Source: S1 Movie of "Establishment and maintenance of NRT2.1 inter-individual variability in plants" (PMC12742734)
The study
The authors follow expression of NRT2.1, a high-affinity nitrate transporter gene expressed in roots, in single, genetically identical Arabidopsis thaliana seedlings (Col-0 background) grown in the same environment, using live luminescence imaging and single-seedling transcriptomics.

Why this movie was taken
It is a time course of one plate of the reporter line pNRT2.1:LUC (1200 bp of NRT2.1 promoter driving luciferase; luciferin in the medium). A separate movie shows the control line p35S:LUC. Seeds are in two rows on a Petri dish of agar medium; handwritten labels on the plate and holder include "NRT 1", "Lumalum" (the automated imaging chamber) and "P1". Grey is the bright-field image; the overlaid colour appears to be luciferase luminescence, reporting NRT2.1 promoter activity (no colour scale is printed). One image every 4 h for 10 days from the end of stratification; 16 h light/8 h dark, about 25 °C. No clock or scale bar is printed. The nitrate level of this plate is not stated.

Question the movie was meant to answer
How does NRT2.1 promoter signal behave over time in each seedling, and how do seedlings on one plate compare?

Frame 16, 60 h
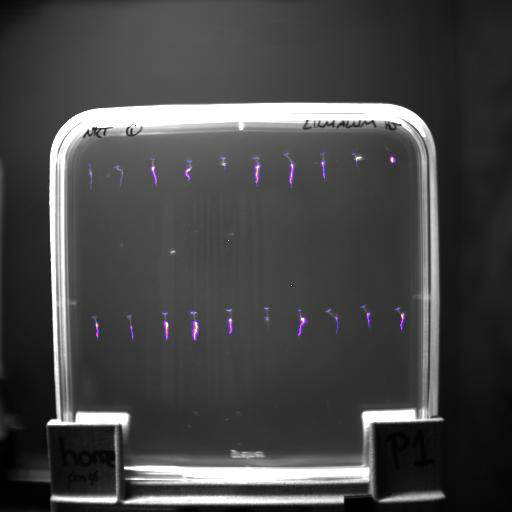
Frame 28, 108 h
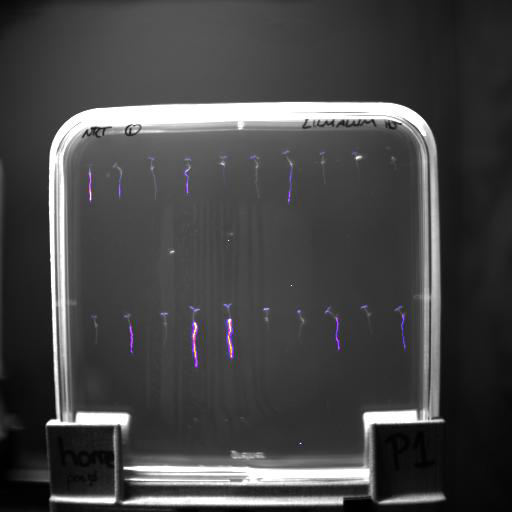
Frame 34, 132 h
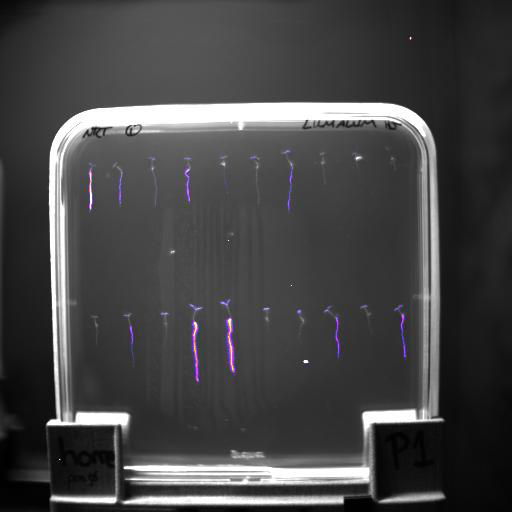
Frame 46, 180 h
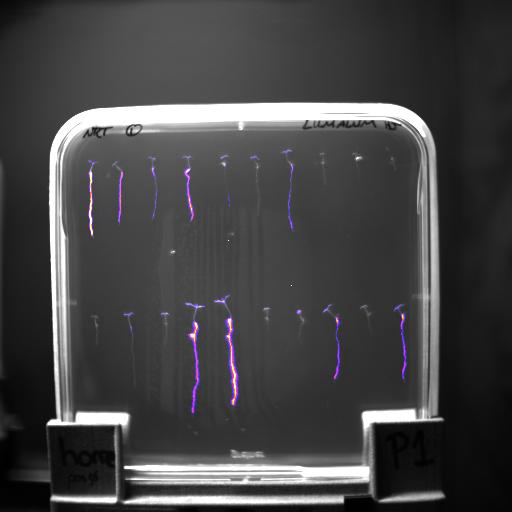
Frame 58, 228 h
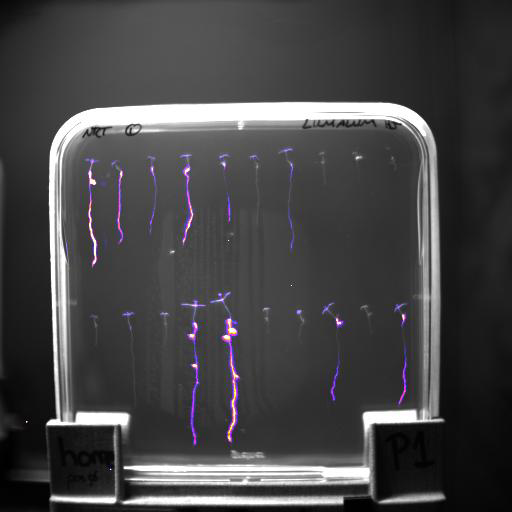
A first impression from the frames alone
Genetically identical seedlings follow separate NRT2.1 promoter trajectories, with rank reversals and growth uncoupled from output. Seen: the lower third is among the brightest at 60 h and dark by 80 h, while the upper first is weak at 60 h and among the strongest from about 128 h. The lower second is strong at 100 h, then nearly dark by 168-180 h while its root keeps lengthening. The lower fourth and fifth dominate throughout. Notes: p35S:LUC siblings vary much less. Inference: each seedling holds a slowly drifting regulatory or physiological state rather than one fixed level. Internal nitrogen, sugar supply, local nitrate and root health all remain possible causes.

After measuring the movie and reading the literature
Two identical-genotype roots go dark but keep growing
On one plate of 20 genetically identical seedlings, a nitrate-transporter reporter reshuffles between plants in the first five days and mostly keeps its order afterwards, but 2 of the 12 roots that keep growing lose their visible signal while still lengthening.

What could not be tested comes first. There is one pNRT2.1:LUC movie, its colour starts at 300 counts, and no second reporter or mRNA was measured in these roots. Causes are therefore inferred, and 'dark' means below display.

Of 20 seedlings, 12 roots keep growing and 8 do not. Nearly all light up between about 30 and 64 h, around germination. The height of that pulse does not predict final output among the 12 growers (rho 0.08). The 8 that fail are dark by about 80 h. Lower third, the first reader's lead example, is one of these: its root stopped, so it does not show growth without output. The authors report such arrest and attribute it to failure of the switch to photosynthesis.

Among growers, order is largely set by 132-152 h (rho 0.87, interval 0.50-0.97; 0.75-0.83 by other measures). This argues against slow drift as the rule and for the authors' statement that relative level is usually maintained. Early reshuffling is not special to NRT2.1, since p35S:LUC roots do it too. Nor is output uncoupled from growth across the plate: longer roots are brighter, also per length (rho 0.80, a check, though this rests on one root length read by eye). Upper first is a real reversal, rank 7 to 2 of 12 after length correction, and a line in Fig 3A matches it.

What remains is 2 of 12. Lower second fades from length-corrected rank 3 to 11 while its root grows steadily from 17 to 82 px. Upper sixth loses its root signal at about 72 h, yet its root grows from 22 to 56 px in bright field. The same colour measure reads near zero on it and clearly positive on its neighbour. Both shoots brighten, which makes loss of substrate unlikely but does not exclude silencing in the root. None of 15 growing 35S roots goes dark, but 0 of 15 against 2 of 12 is not significant (p=0.19).

The paper measured only seedlings with lateral roots, five on this plate, and all five end bright. The two faders are therefore outside its plots, although its text says roots grow at low or high expression and that some signals decrease.

The finding is real in outline and mostly published. The two faders are a lead: measure raw counts in every growing root on all plates, then endogenous NRT2.1 mRNA in the dark ones. Low mRNA means a silent gene; normal mRNA means a silenced reporter.

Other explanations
Root failure: accounts for 8 of 20 seedlings, including L3 (90%); not L2 or U6, which grow. Loss in 4 arrested 35S roots is slower (32-51% of peak left at 80 h, against 0-1% in arrested NRT2.1 roots); the display floor may exaggerate this.
Luciferin or oxygen shortage for L2/U6: 10%. Their shoots brighten (L2 3.4 -> 11.1, U6 4.0 -> 6.4). Weak argument: shoots of arrested plants are lit too.
Transgene silencing limited to the root: 15%; lit shoots do not exclude it. Untested.
Local nitrate, gel contact or streaks: 15%. L3 lies in a streaked region, as does U6 late; L2 does not obviously. The paper's transfer test argues against microenvironment in general.
Dim but present signal below 300 counts: likely for part of it; 'off' cannot be claimed, only 'below display'.
Scaling artefact: rejected; one colour scale (Fig 3B) and opposite trends in the same frames. A daily rhythm exists but is smaller than the multi-day fall in L2.
Root size: rejected as sole cause of the U1 and L2 rank changes, which persist after length correction.

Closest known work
Nearest, opened: PMC12742734 (source). Same plate; divergence, maintenance, arrest and growth at low or high expression are reported. Left as new: the two growing roots that fall below display, excluded by the lateral-root filter.
PMC7770228 (opened by keyword): photosynthesis genes co-vary between identical seedlings; no match for NRT2 or luciferase, so no following of one plant's reporter found.
PMC5962593 (opened by keyword): PRC2 restrains NRT2.1 and ProNRT2.1:LUC transcript rises in clf; nothing found on single plants over time.
PMC10480265 (opened by keyword): carbon starvation in darkness stops root growth irreversibly; resembles the arrested class, different conditions.
PMC6346214 (opened by keyword, no matches): abstract reports variability between identical plants across 24 h.
PMC12236341 (abstract only): PRC2 in the same seedling transition.

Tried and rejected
General uncoupling of growth from output: rejected, longer roots are brighter. Lower third as uncoupling: rejected, its root stopped. Slow drift as the rule: not supported after day 5. Early reshuffling as NRT2.1-specific: rejected, 35S reshuffles too. 35S difference in dark growers: not significant. Earlier automatic root lengths were wrong for U4, U5 and L10 and were re-measured; U3 and U5 still failed in part. The literature search for spontaneous reporter silencing in single seedlings returned nothing relevant.

